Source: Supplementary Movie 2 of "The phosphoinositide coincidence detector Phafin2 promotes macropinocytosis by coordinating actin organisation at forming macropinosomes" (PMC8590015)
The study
The authors film living human cells during macropinocytosis, the actin-dependent uptake of extracellular fluid in which membrane ruffles give rise to large vesicles called macropinosomes. They ask where and when Phafin2, a protein with PH and FYVE domains, is found in this process and what it does.

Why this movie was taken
It belongs to a set comparing the timing of Phafin2 with that of known markers of early endosomes and macropinosomes. The cells are hTERT-RPE1 (human retinal pigment epithelium) stably expressing low levels of Phafin2-GFP (green) and transiently transfected with tagged APPL1, an early endocytic adaptor protein (red). By the general methods, cells were stimulated with hepatocyte growth factor just before imaging, and images were deconvolved. The large left panel is the merge; the two right panels appear to show an enlarged part of the same cell, Phafin2 above and APPL1 below. One image every 5 s; the printed clock runs from 0 to 895 s. No scale bar is visible in the first and last frames.

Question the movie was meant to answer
When and where does each of the two proteins appear on macropinosomes, and how do their timings compare?

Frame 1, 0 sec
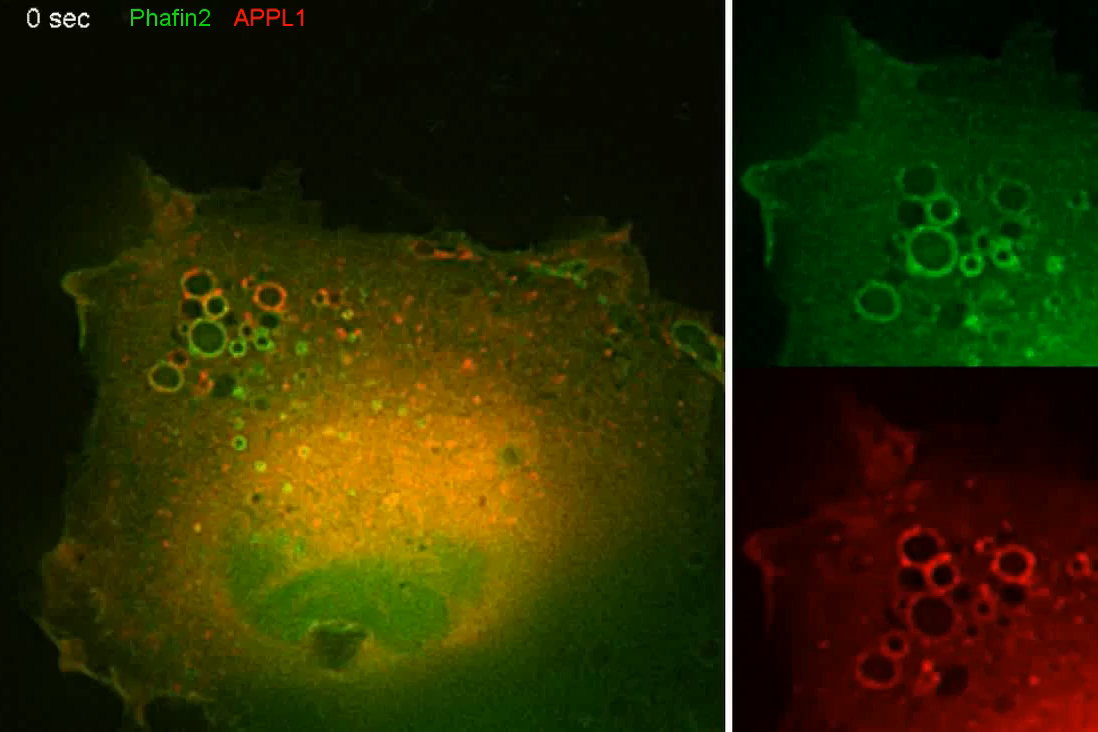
This human epithelial cell is drinking extracellular fluid. HGF normally acts through its receptor Met to drive PI3-kinase signalling and Rac-dependent actin ruffling; ruffles fold over and seal fluid into macropinosomes, which move inward, shrink, fuse and mature. In other work, APPL1 marks early endosomes by binding Rab5 and membrane, and leaves as PI3P builds up and recruits FYVE-domain proteins. Phafin2's FYVE domain can bind PI3P, while its PH domain offers a second membrane contact, so the movie asks whether it follows APPL1, overlaps with it or also acts earlier.

Uptake is already well under way. A cluster of macropinosomes sits just inside the ruffling margin, their fluid-filled lumens dark because they exclude the cytosolic proteins. Their coats differ: some carry mostly APPL1, neighbours carry mostly Phafin2, and several carry both, so the two can share one membrane. Smaller Phafin2-rich vesicles lie deeper, toward the nucleus, whereas APPL1 also marks many small puncta, probably APPL1 endosomes. This mixture probably reflects different ages, but one frame cannot give the order. Both proteins also have large diffuse pools, strongest in the thick perinuclear cytoplasm; Phafin2 enters the nucleus, where APPL1 is weak. Signal along the margin may partly reflect folded membrane and cytoplasm rather than specific recruitment.

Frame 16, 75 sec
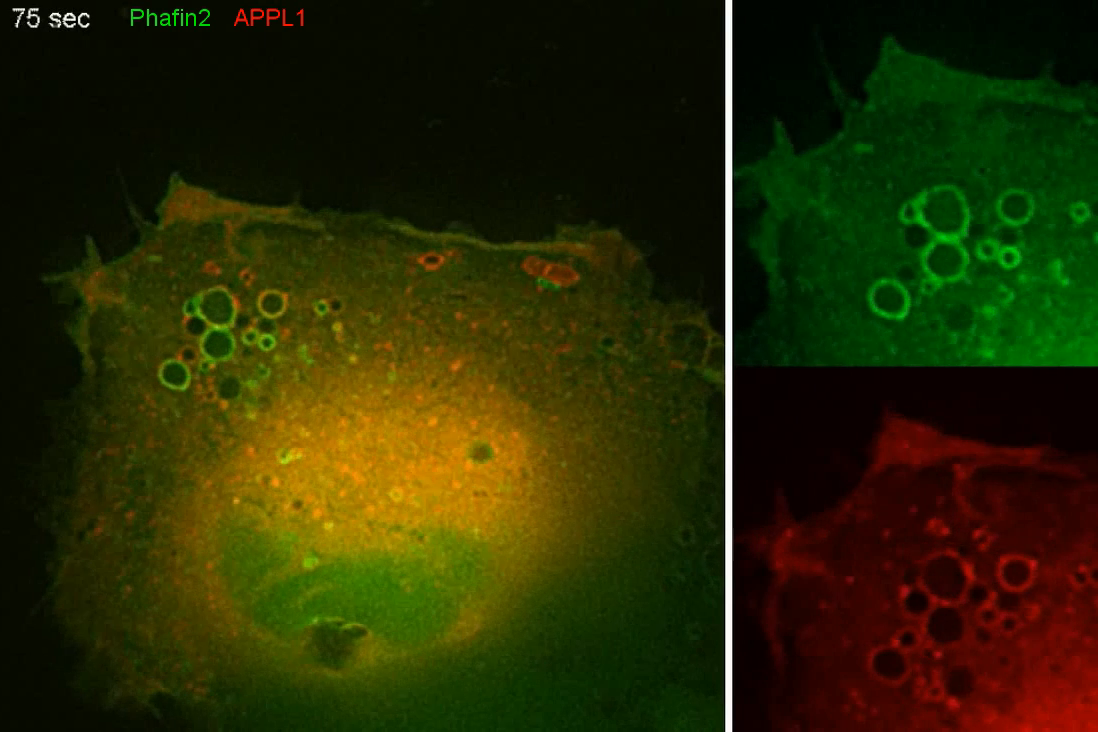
The macropinosomes are maturing as they merge: APPL1 declines on individual vesicles while Phafin2 persists or builds up. The APPL1-rich vesicle nearest the margin fuses with its smaller neighbour; their shared outline is still elongated at 60 s and almost round by 75 s, as expected once two membranes become one and tension smooths the junction. The merged coat is now mainly Phafin2. A separate vesicle beside it gains Phafin2 without fusing, and the one nearest the lateral edge loses APPL1, so fusion alone cannot explain the switch. Rising PI3P probably favours Phafin2's FYVE domain as APPL1 lets go.

At the leading margin one compartment already carries strong APPL1 at 0 s. Another gains it from about 35 s, with little Phafin2, where Phafin2-rich folds faded within the first 10 s. That hints at an earlier Phafin2 phase, though continuity is uncertain. Meanwhile the thin front lamella draws back into a thick ridge carrying both proteins, probably a folding ruffle; much of that signal may be cytoplasmic thickness.

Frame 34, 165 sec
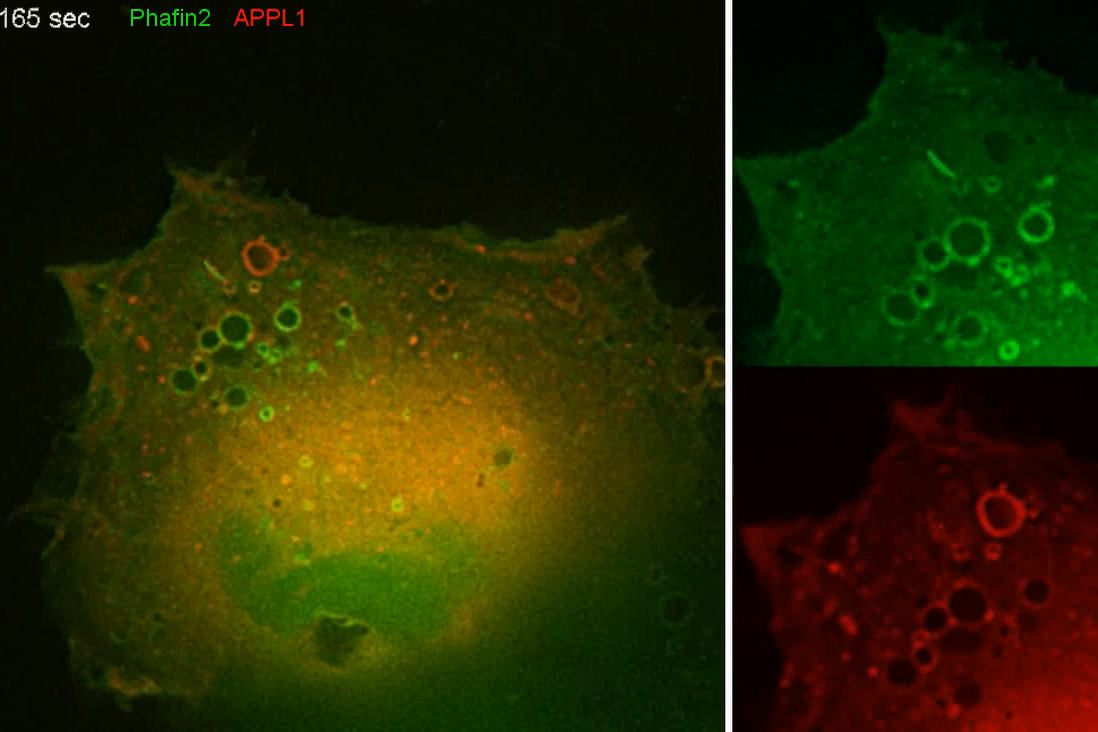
A new macropinosome shows that Phafin2 acts in two phases, with an early pulse before APPL1 coats the vesicle. The ruffle behind the front, bright in both proteins' diffuse signal, curls into a cup by 90–105 s. Phafin2 outlines a small lobed compartment there from 110 s, peaks near 125 s as it rounds up, and has largely gone by 135 s. An APPL1 ring builds from 140–145 s and is strong by 150–165 s, when Phafin2 is nearly absent. This supports the earlier hint of an initial Phafin2 phase. So brief a pulse suggests a short-lived membrane signal around sealing, though the frames do not show closure itself. In other work the early coat needs PI3P and PI4P together [PMC10178739], so a little PI3P may already be present.

Near the lateral edge, a bright Phafin2 spot at 115–120 s has dimmed sharply by 125 s, and an APPL1-positive structure later lies nearby, possibly the same compartment.

On older macropinosomes, one beside the large fused vesicle steadily loses APPL1 but keeps Phafin2. Phafin2 is not permanent, however: the deeper vesicle touching the fused one fades between about 100 and 135 s, and the lateral vesicle dims sharply between 150 and 165 s, perhaps through PI3P turnover, although a focus shift could contribute.

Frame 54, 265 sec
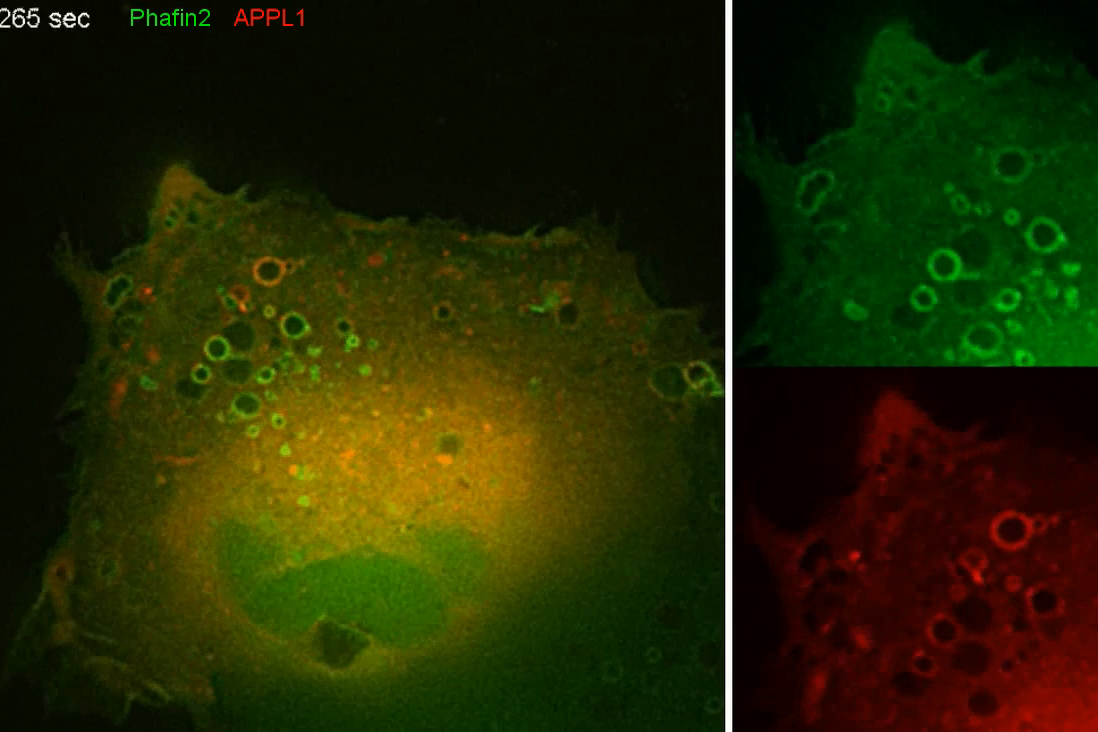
The macropinosome that took on APPL1 by 150–165 s now enters its second Phafin2 phase, completing the sequence on one vesicle: brief Phafin2, APPL1, then Phafin2 again. Phafin2 remains nearly absent through about 230 s, then forms a clear ring by 265 s while APPL1 is dimmer but still present. The overlap suggests a gradual handover, probably as PI3P accumulates.

The large fused macropinosome meanwhile loses Phafin2, mostly between 180 and 200 s, while its smaller neighbour keeps its coat. This vesicle-specific loss makes real release more likely than focus drift, perhaps through PI3P turnover.

New uptake repeats the early pulse. Near the front a small vesicle carries a Phafin2 ring from 175 to about 200 s; the Phafin2-lined strand beside it is a separate membrane, since both are present at 170–175 s. At the lateral edge Phafin2 marks an elongated compartment from 185 to 215 s and is gone by 225 s; APPL1 then builds up at that spot from about 240 s, the same order on what looks like a flattened compartment. Phafin2 also flashes behind the front ruffle (205–235 s). By 265 s it outlines a lobed, APPL1-poor compartment at the lateral corner, probably newly forming or just sealed.

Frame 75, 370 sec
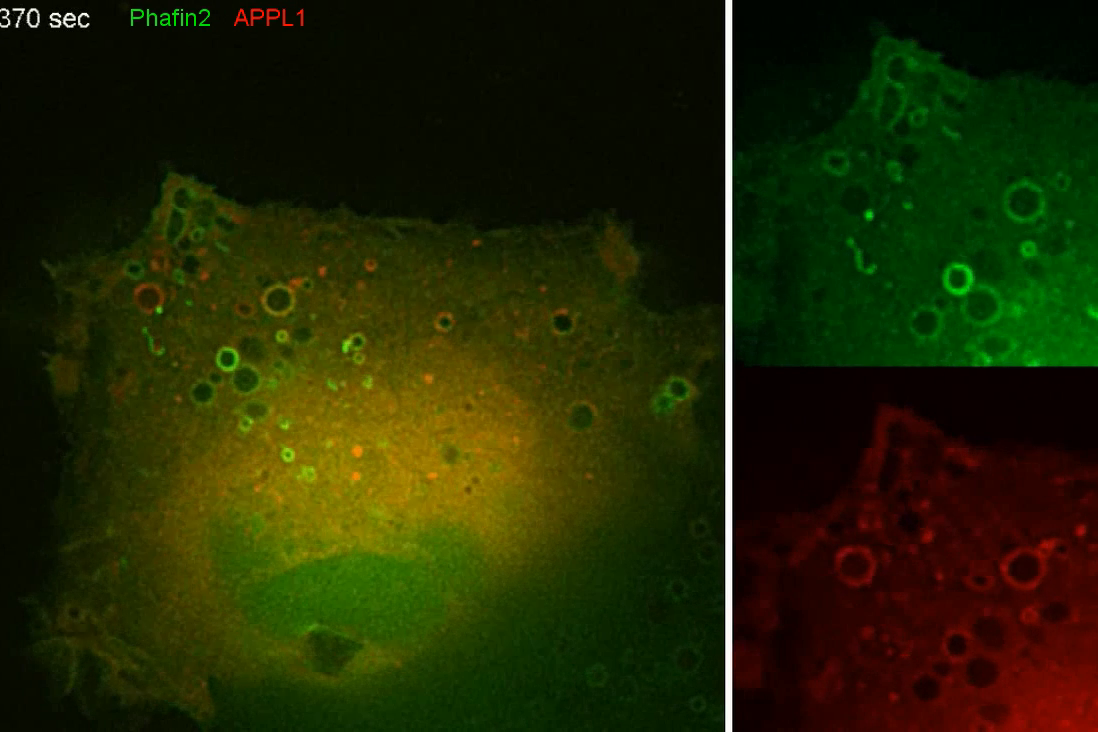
A second macropinosome now repeats the sequence seen earlier. The lobed lateral-corner compartment opens into a smooth oval with a strong Phafin2 coat by 280 s, loses nearly all Phafin2 by 300 s, gains a faint APPL1 ring at 320 s and is strongly APPL1-coated by 350–370 s. At 300 s it has neither coat clearly, so APPL1 does not simply displace Phafin2; the first Phafin2 signal probably ends when a short-lived membrane cue around closure disappears.

A small compartment beside it takes another course. Phafin2 lights up its closed outline at 305 s, a tail grows from it at 310 s, and by 315 s only a bright strand is left, which bends and breaks up from 350 s. The compartment has probably collapsed rather than matured; a companion movie of a Phafin2-knockout cell shows a macropinosome collapsing through a similar tubule. A second strand follows nearby from 335–340 s.

The later handover is slower. The macropinosome that regained Phafin2 by 265 s still carries both proteins at 370 s. The older vesicle that had swapped APPL1 for Phafin2 loses its Phafin2 between about 275 and 305 s while a neighbour stays bright, so each keeps its own clock. Phafin2-lined, APPL1-poor compartments crowd the front corner from about 280 s, probably new cups or just-sealed vesicles.

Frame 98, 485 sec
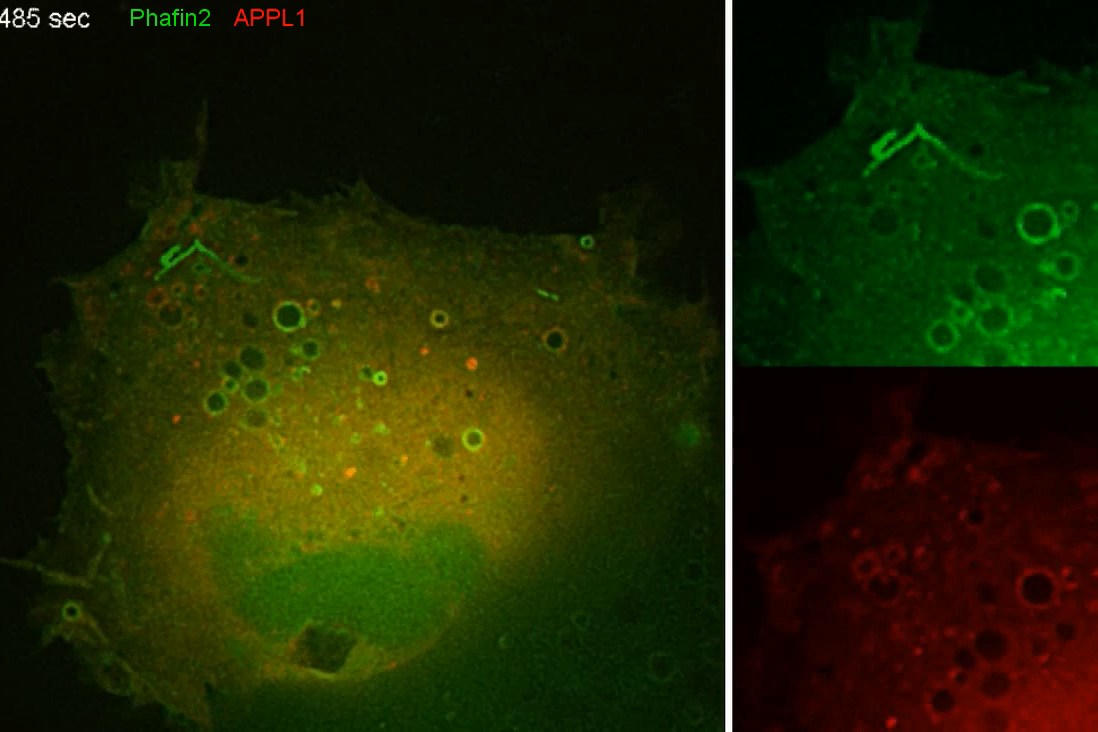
A large compartment at the front corner collapses, and Phafin2 marks the membrane left behind. By 410 s the compartments crowded there have little coat, and the largest lumen survives until 420 s, then vanishes by 430 s. Between 430 and 445 s Phafin2 abruptly lines connected strands and the loops around the remaining smaller lumens, with almost no APPL1. The loops then flatten into bent, still bright strands by 485 s. Fluid has probably drained or been squeezed out, perhaps by cortical actin; tubules cannot be excluded. This coat lasts at least 40 s, so early Phafin2 need not be a brief flash.

A small vesicle near the lateral macropinosome survives instead and repeats the usual order: Phafin2 rings it from about 370 to 395 s, the lumen is nearly bare at 405–420 s, and an APPL1 ring in the same place is clear from about 430 s through 485 s.

The lateral macropinosome loses much of its APPL1 from 410 to 485 s, with Phafin2 still weak, so the handover need not overlap strongly. The long-overlapping macropinosome becomes more Phafin2-rich but retains APPL1. Deeper, the brightest clustered vesicle sheds Phafin2 by 445 s while its neighbours keep theirs, again showing independent timing.

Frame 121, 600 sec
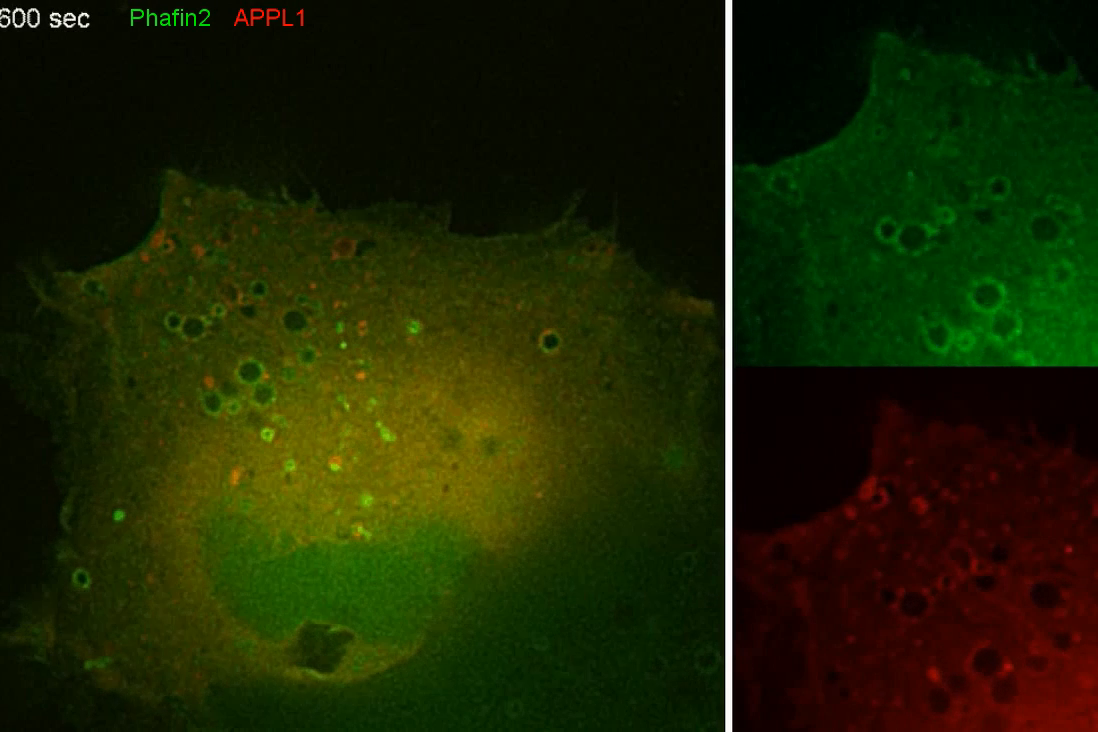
The macropinosomes behind the front corner reach their second Phafin2 phase, so the cycle is repeating across a whole group. Small vesicles there carry APPL1 rings with little Phafin2 through 525–540 s; by 580–600 s several gain Phafin2 rings as APPL1 fades, among them the one beside the lateral macropinosome that became APPL1-coated around 430 s. The lateral macropinosome itself regains only a weak Phafin2 ring.

The long-overlapping macropinosome leaves that phase: Phafin2 stays bright through 540 s, weakens by 560 s and is nearly gone by 580 s, about five minutes after it returned. Its APPL1 gathers into a cap on one side before fading. The lumen persists and neighbouring coats remain, so PI3P turnover or conversion is more likely than focus drift.

The Phafin2 strands resolve into one long, curved strand at 505 s, whose tip reaches the rim of that macropinosome by 505–520 s, then shrink and vanish by 540 s with no APPL1-coated descendant. They may have fused with it, or lost the recruiting lipid. Uptake continues: Phafin2 outlines a new compartment at the front margin from 525 to 560 s. Its lumen stays visible without a coat until about 590 s and then gains an APPL1 ring by 595–600 s, so the early order repeats with an unusually clear gap.

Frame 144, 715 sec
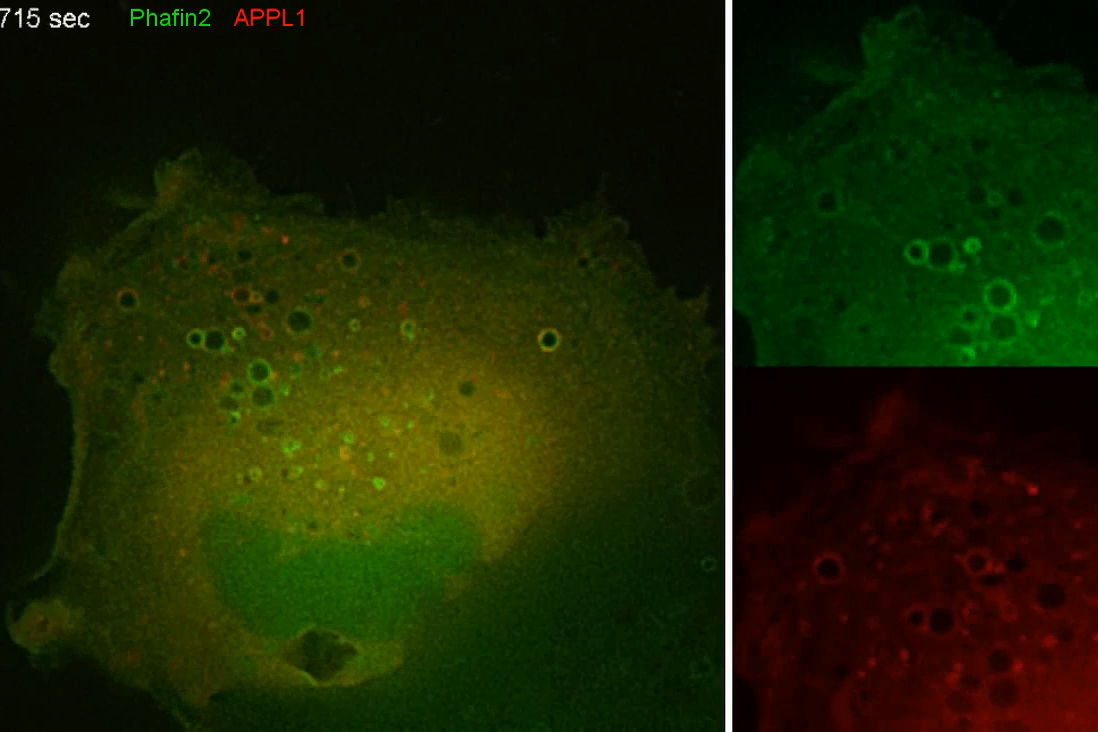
The cell is rebuilding its ruffling margin while macropinosomes formed earlier keep moving through their coats. A lateral ruffle rounds into a lobe by 660 s, then spreads, and thin lamella fills the concave gap beside the front corner by 715 s. Both proteins are visible in these folds, but cytoplasmic thickness may account for much of that.

Behind this edge, the lateral compartment outlined by Phafin2 at 600 s keeps that coat until 615 s and loses it by about 620 s. Its lumen becomes faint beneath the swelling lobe at 640–650 s; a round vesicle is then clear there from 660 s and takes on an APPL1 ring by 680–695 s. If it is the same vesicle, as its place suggests, about a minute passed with little of either coat. A weak Phafin2 ring accompanies APPL1 at 715 s, so the later separation is incomplete.

Another macropinosome, in the front group, becomes strongly APPL1-coated by 610–620 s with little Phafin2. An APPL1-lined thread runs inward beside it from about 605 to 665 s, perhaps a recycling tubule or a membrane fold. The vesicle keeps APPL1 as it shrinks by 715 s. Its neighbour has lost its Phafin2 ring while keeping its lumen. In the deeper cluster one vesicle loses most of its Phafin2 whereas the largest stays coated, again favouring vesicle-specific lipid turnover.

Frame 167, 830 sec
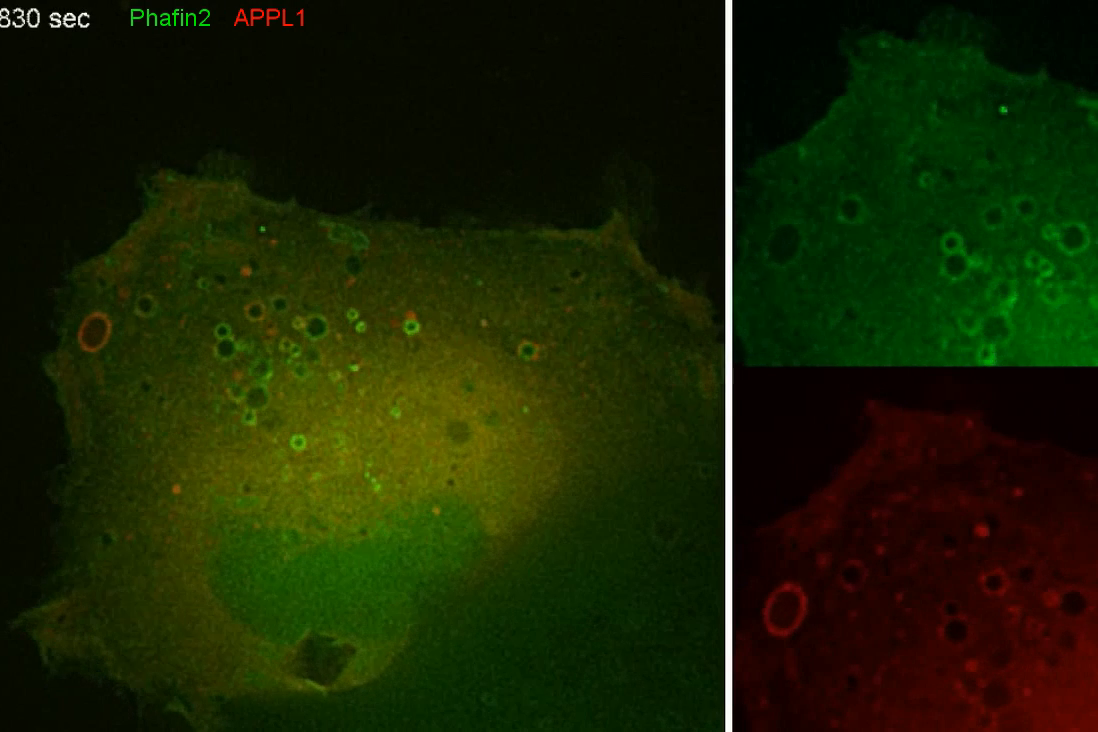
Another macropinosome now repeats the early order, and quickly. At the lateral corner, where the ruffle has thickened, Phafin2 outlines a lobed, APPL1-poor compartment from 765 s, peaks at 775–780 s and is gone by 790 s. APPL1 appears on it at 800 s while it is still pinched in the middle; the vesicle opens into an oval by 810 s and carries a clear APPL1 ring at 830 s, with almost no Phafin2. APPL1 thus follows about 10–15 s after Phafin2 has left, and rounding probably reflects a sealed vesicle freed from cortical actin and shaped by membrane tension.

The front-corner ruffle makes a similar attempt: Phafin2 rings a small APPL1-poor compartment there from about 770 to 795 s and is gone by 800 s, while a Phafin2 strand just behind it appears at 785 s and shortens by 800 s.

The macropinosome that gained APPL1 around 695 s has moved inward; its APPL1 dims by 780 s and then partly recovers, with only a weak Phafin2 ring, so its handover is unclear. A front-group neighbour gains a little Phafin2 while keeping APPL1. Deeper, the brightest large vesicle dims and appears to shrink after 790 s, consistent with coat loss and membrane retrieval, though a focus shift could contribute. Uptake continues: Phafin2 outlines an irregular new compartment near the front margin at 830 s.

